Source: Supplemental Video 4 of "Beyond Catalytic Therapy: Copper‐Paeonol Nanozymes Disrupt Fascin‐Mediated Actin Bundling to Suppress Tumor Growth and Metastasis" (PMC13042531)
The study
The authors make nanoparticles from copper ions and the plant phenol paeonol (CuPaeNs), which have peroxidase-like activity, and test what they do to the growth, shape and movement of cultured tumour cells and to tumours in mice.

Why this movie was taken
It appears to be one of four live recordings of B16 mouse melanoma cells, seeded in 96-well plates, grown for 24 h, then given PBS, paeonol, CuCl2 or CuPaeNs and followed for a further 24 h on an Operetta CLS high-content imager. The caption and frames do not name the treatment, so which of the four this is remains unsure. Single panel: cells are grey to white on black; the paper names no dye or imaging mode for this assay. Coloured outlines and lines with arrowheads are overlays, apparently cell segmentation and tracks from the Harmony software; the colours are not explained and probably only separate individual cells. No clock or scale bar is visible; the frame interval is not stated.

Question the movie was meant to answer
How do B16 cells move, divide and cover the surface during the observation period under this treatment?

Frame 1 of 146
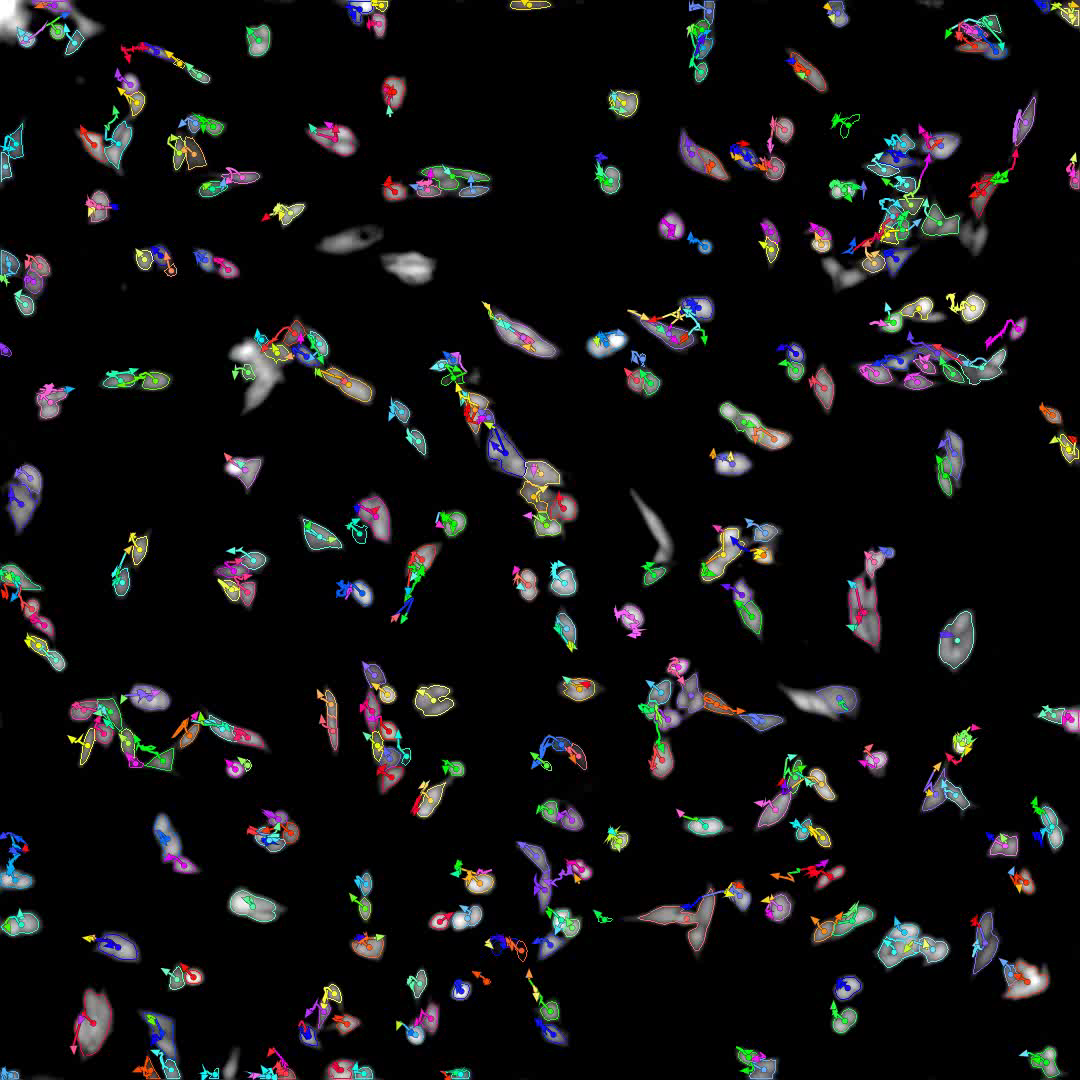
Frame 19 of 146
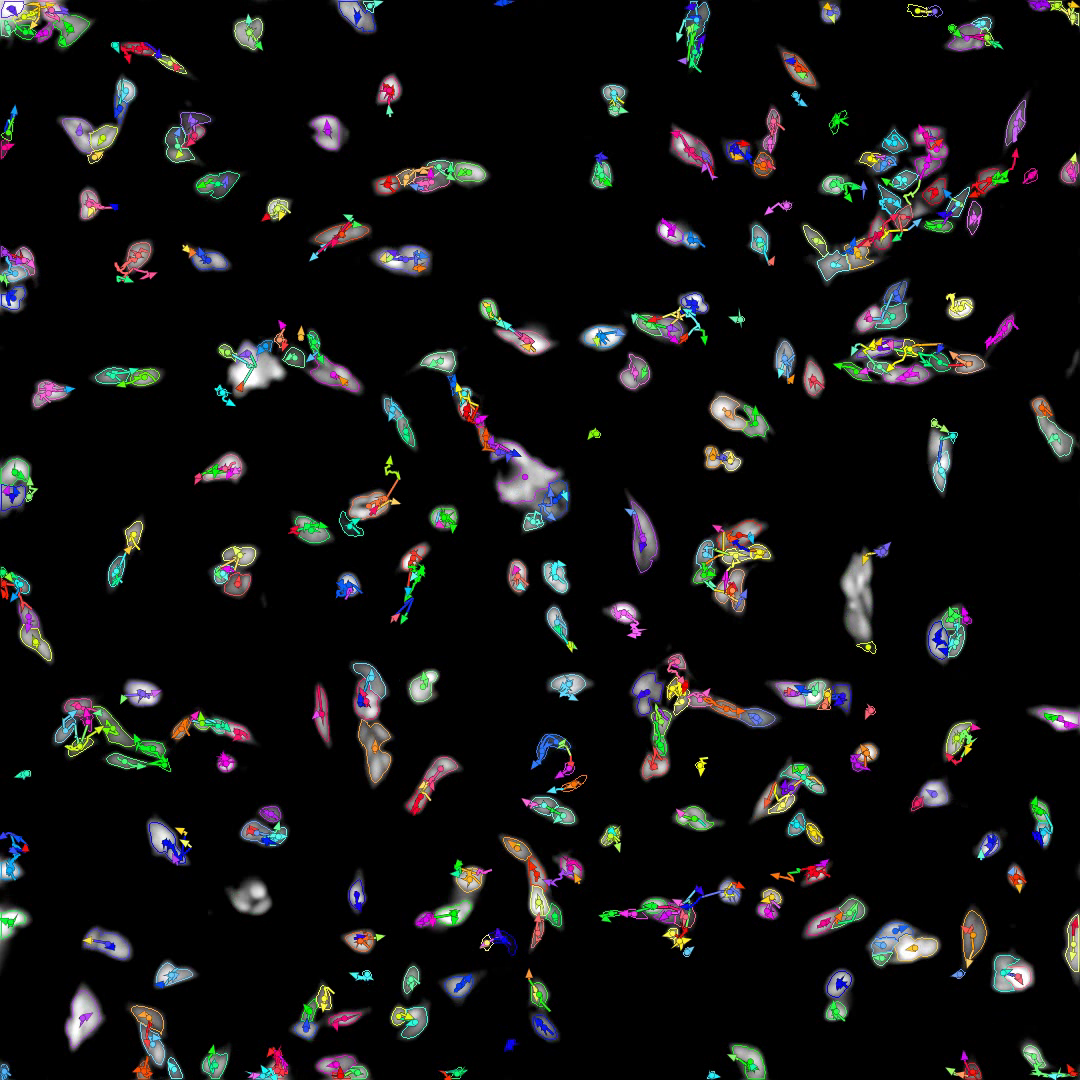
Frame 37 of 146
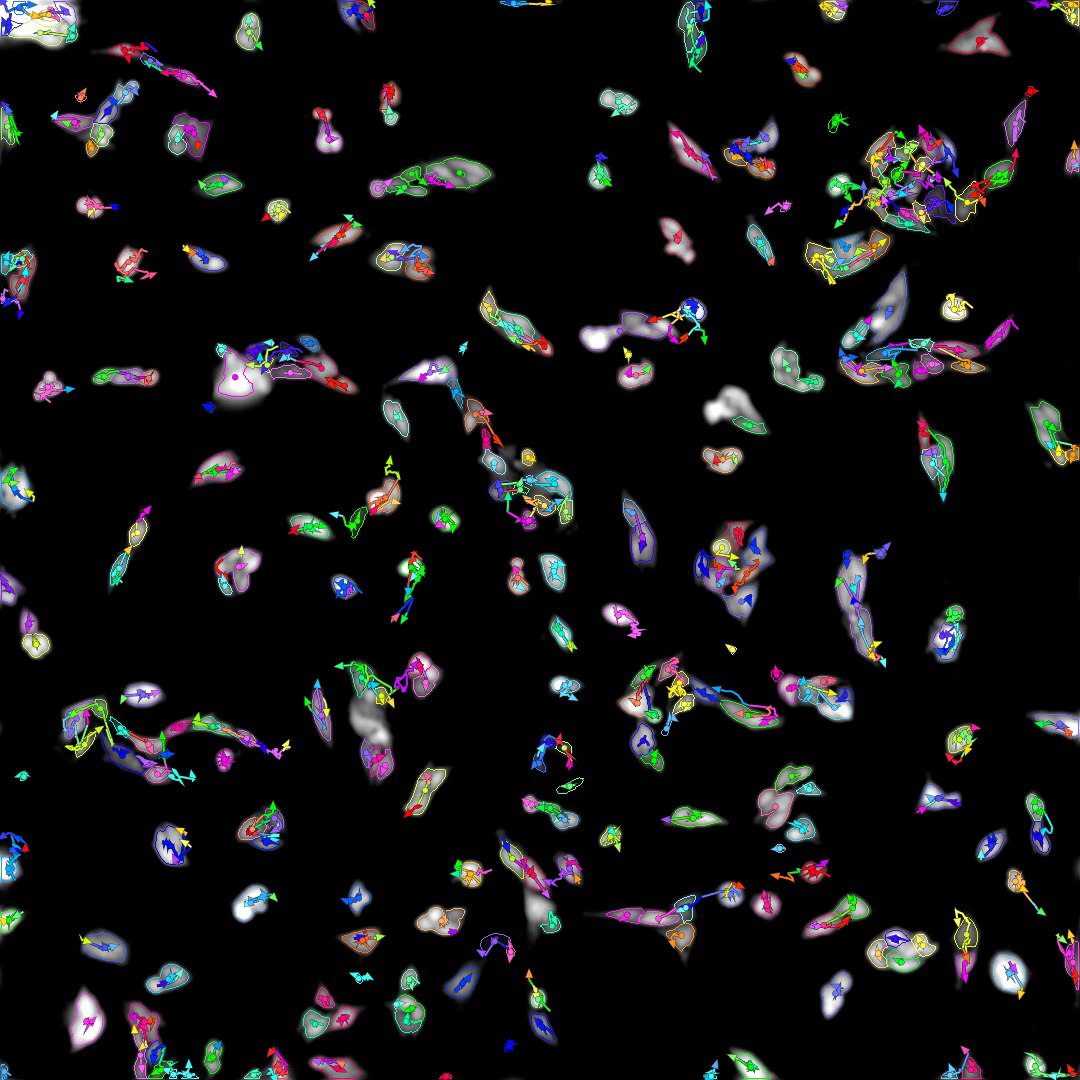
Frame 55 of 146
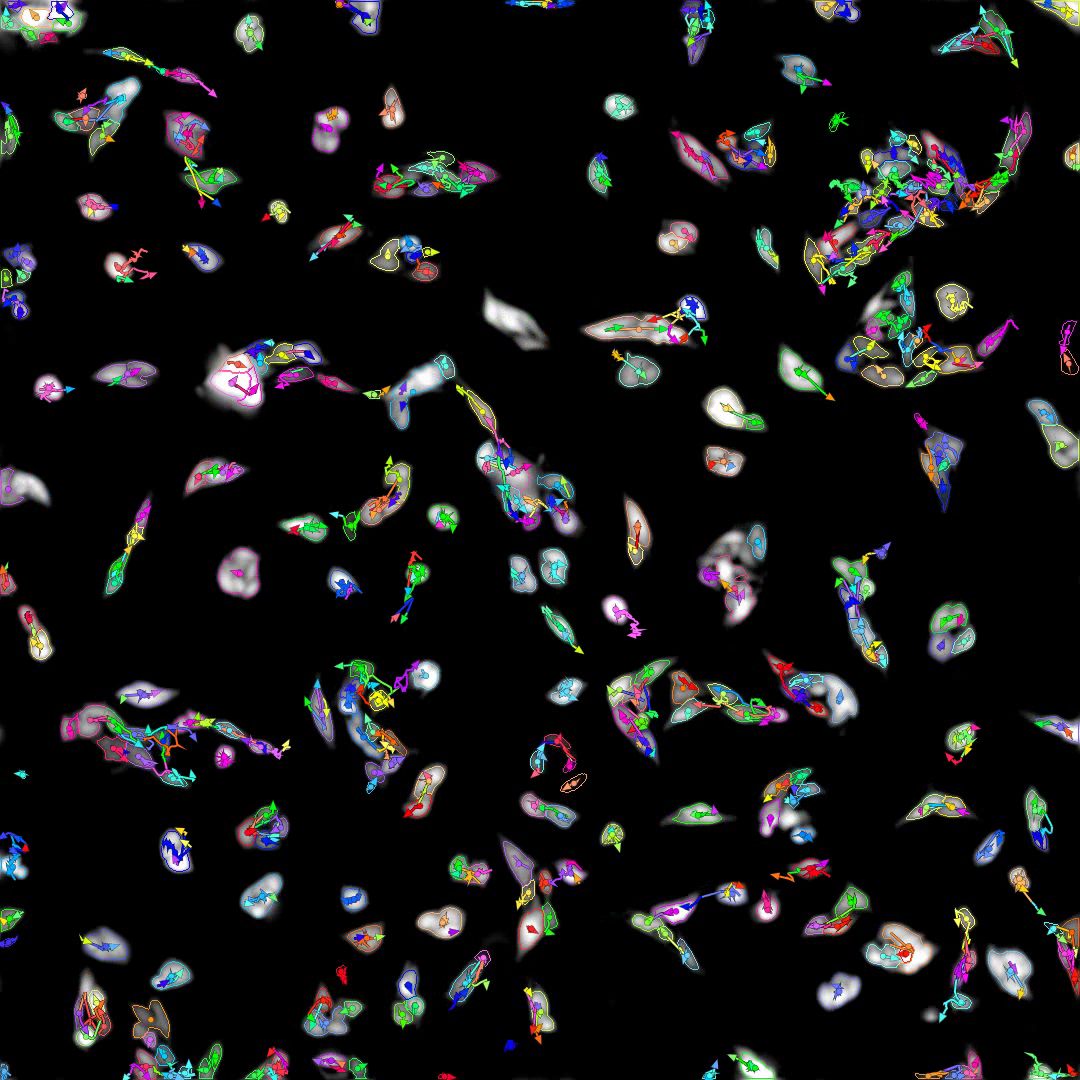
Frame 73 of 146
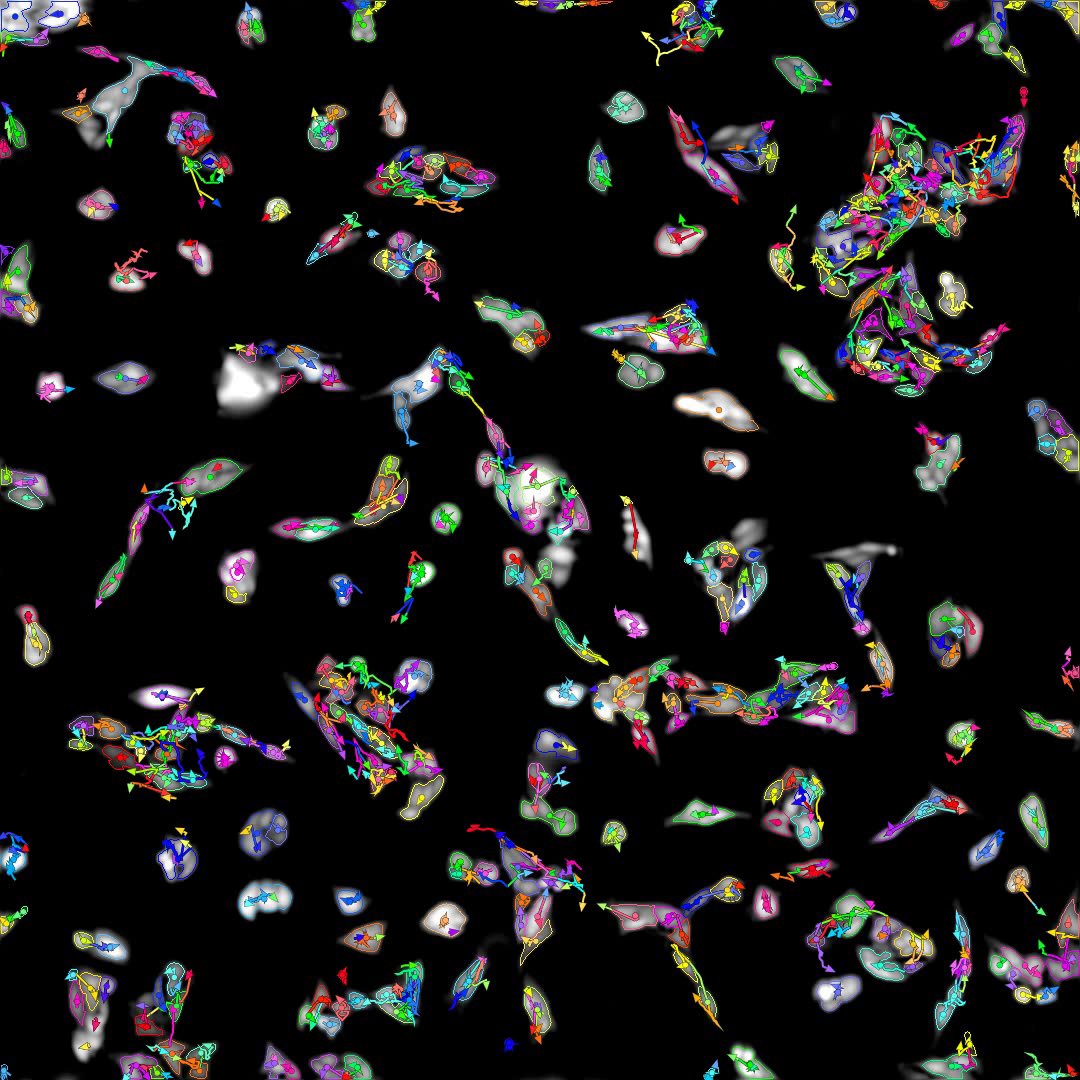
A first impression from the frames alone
A solitary cell stays in place, thickens, lobes and smooths again, and never yields two spread daughters. Seen: this cell barely shifts while neighbouring groups multiply. It goes from small and fairly dim to larger and much brighter by about frames 87-140. It pushes out small lobes and draws them back in around frames 127-134, is smooth and round by frame 140, then is lobed again at the end. Established: cells that keep adding mass without completing division occur in G2 or mitotic arrest, failed cytokinesis and endoreplication, and stressed cells bleb. Inference: growth without division followed by repeated failed separation fits the sequence better than simple death, because the body persists and brightens. If other wells show it at different frequencies, it could be a treatment-sensitive state that a coverage readout would miss.

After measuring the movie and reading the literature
"Undividing" melanoma cell is probably a compact clone
A lone melanoma cell that seemed to grow all day without dividing actually passes through a division-like pinch, and three similar objects that pinched and smoothed later opened into several parts, so it is most likely a small tight clone, although no nucleus was visible to prove it.

The test that would settle this, a nuclear or membrane marker on this cell, cannot be run on the movie. What follows is inference from outlines of one object.

That object is real and largely as described: compact, isolated, drifting only 13 px in 145 frames, growing from about 420 to 1170 px, lobed at frames 128-132, smooth by 136-140 and lobed again at the end. The description omits a key episode. At frames 66-76 the body shrinks from about 700 to 395 px, pinches into a dumbbell and regrows. Rounding followed by a figure-8 is the standard label-free sign of division, whose final separation is hard to see.

Its area growth is ordinary: 2.7-2.9-fold, against 2.75-fold for the field. Its intensity rises more than the field's (about 3.4 against 2.55), but matches the median of seven founders that stayed isolated.

The main evidence comes from comparators. Three other isolated founders contract or pinch, look like one smooth body for hours, and later open into several parts: two in this movie and one in Video 1 that pinches at the same time as the target and opens only after frame 125. A smooth outline after a pinch therefore does not show failed division here. The simplest reading is a tight clone of about 3-4 cells, at about 75%.

Several results go against it. The target is the only one of ten viewed objects with no lasting division into several outlines by the last frame. Its two episodes are about 10 h apart (time scale inferred from 24 h over 145 frames), shorter than the field's area doubling of about 16 h. Contraction alone is not proof of mitosis: one founder contracts twice within 5.7 h, another becomes multi-part without a scored contraction. Isolated survivors are a selected 7 of 110 founders. Failed cytokinesis with a reversed multipolar division thus remains at about 15%; abnormal mitosis was rare (under 2%) in two untreated human lines but was not measured for B16.

The paper plots only well-level speed, displacement and area, and no single-cell fate was found in the passages, figure and captions read; supplement images could not be displayed. By image match the well is the PBS control, so no treatment effect is implied, and one field per condition cannot test one.

Verdict: observation partly confirmed, since the division-like episode was missed; growth without division not supported; ordinary and of low interest.

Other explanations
1. Failed cytokinesis, then a reversed multipolar division. For: dumbbell that becomes smooth (f73-90), 3-4 lobes drawn back (f128-136), no lasting separation by f145, alone among 10 viewed. Against: 3 comparators with the same pinch-then-smooth outline later opened; in untreated MGC-803 and MCF-7 cells 99.3% and 98.2% of mitoses were normal, not measured for B16. About 15%.
2. Growth with no mitosis (G2 or endoreplication). Against: dumbbell and second lobing episode. About 3%.
3. Dying or blebbing cell. For: late rounding, brightness, lobing. Against: net growth and smoothing after lobes. No death dye; late death of part of a clone is possible. About 5%.
4. Display scaling or focus alone. Mean foreground grey falls across the field (112 to 102) and area grows; local focus or rounding may add to the brightness. About 2%.

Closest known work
PMC6838936 (opened by passages), nearest: label-free fate tracking in which rounding marks mitotic entry, a "figure 8" marks anaphase, and the end of cytokinesis is hard to score. Same: the shapes at f66-76 and the limit met here. Differs: a brightfield protocol, not B16.
PMC6721694 (opened by passages): slippage, cytokinesis failure and fusion give polyploid cells that may divide multipolarly, rare in controls. Same: the outline sequence of rival 1. Differs: human lines, heat shock.
Left as new: nothing established; only a single ambiguous B16 example.
Titles and openings only, not opened: PMC9957731, PMC11090133, PMC10551030, PMC5310078.

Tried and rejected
- Dilated overlay mask underestimated the body; replaced by interpolation.
- One close-up on the wrong crop; one founder-tracking run with no output, rewritten.
- Brightness as cell mass: rejected, since integrated grey falls by about 40-50% during the contraction and then recovers, and late pixels saturate.
- Contraction alone as a mitosis marker: rejected as proof (5.7 h gap in one founder; no scored contraction in a multi-part one). At least one contraction: 7/7 isolated founders but 21/49 of all Video 4 founders tracked for 60 frames or more.
- Treatment sensitivity: single-blob counts (3/7, 3/5, 0/8, 20/36) come from one field each, and merging removes most founders in dense wells (103 of 110 in Video 4), so survivors are a selected group. No claim made. CuPaeNs-like single blobs range from shrinking to growing (0.52-5.24-fold).

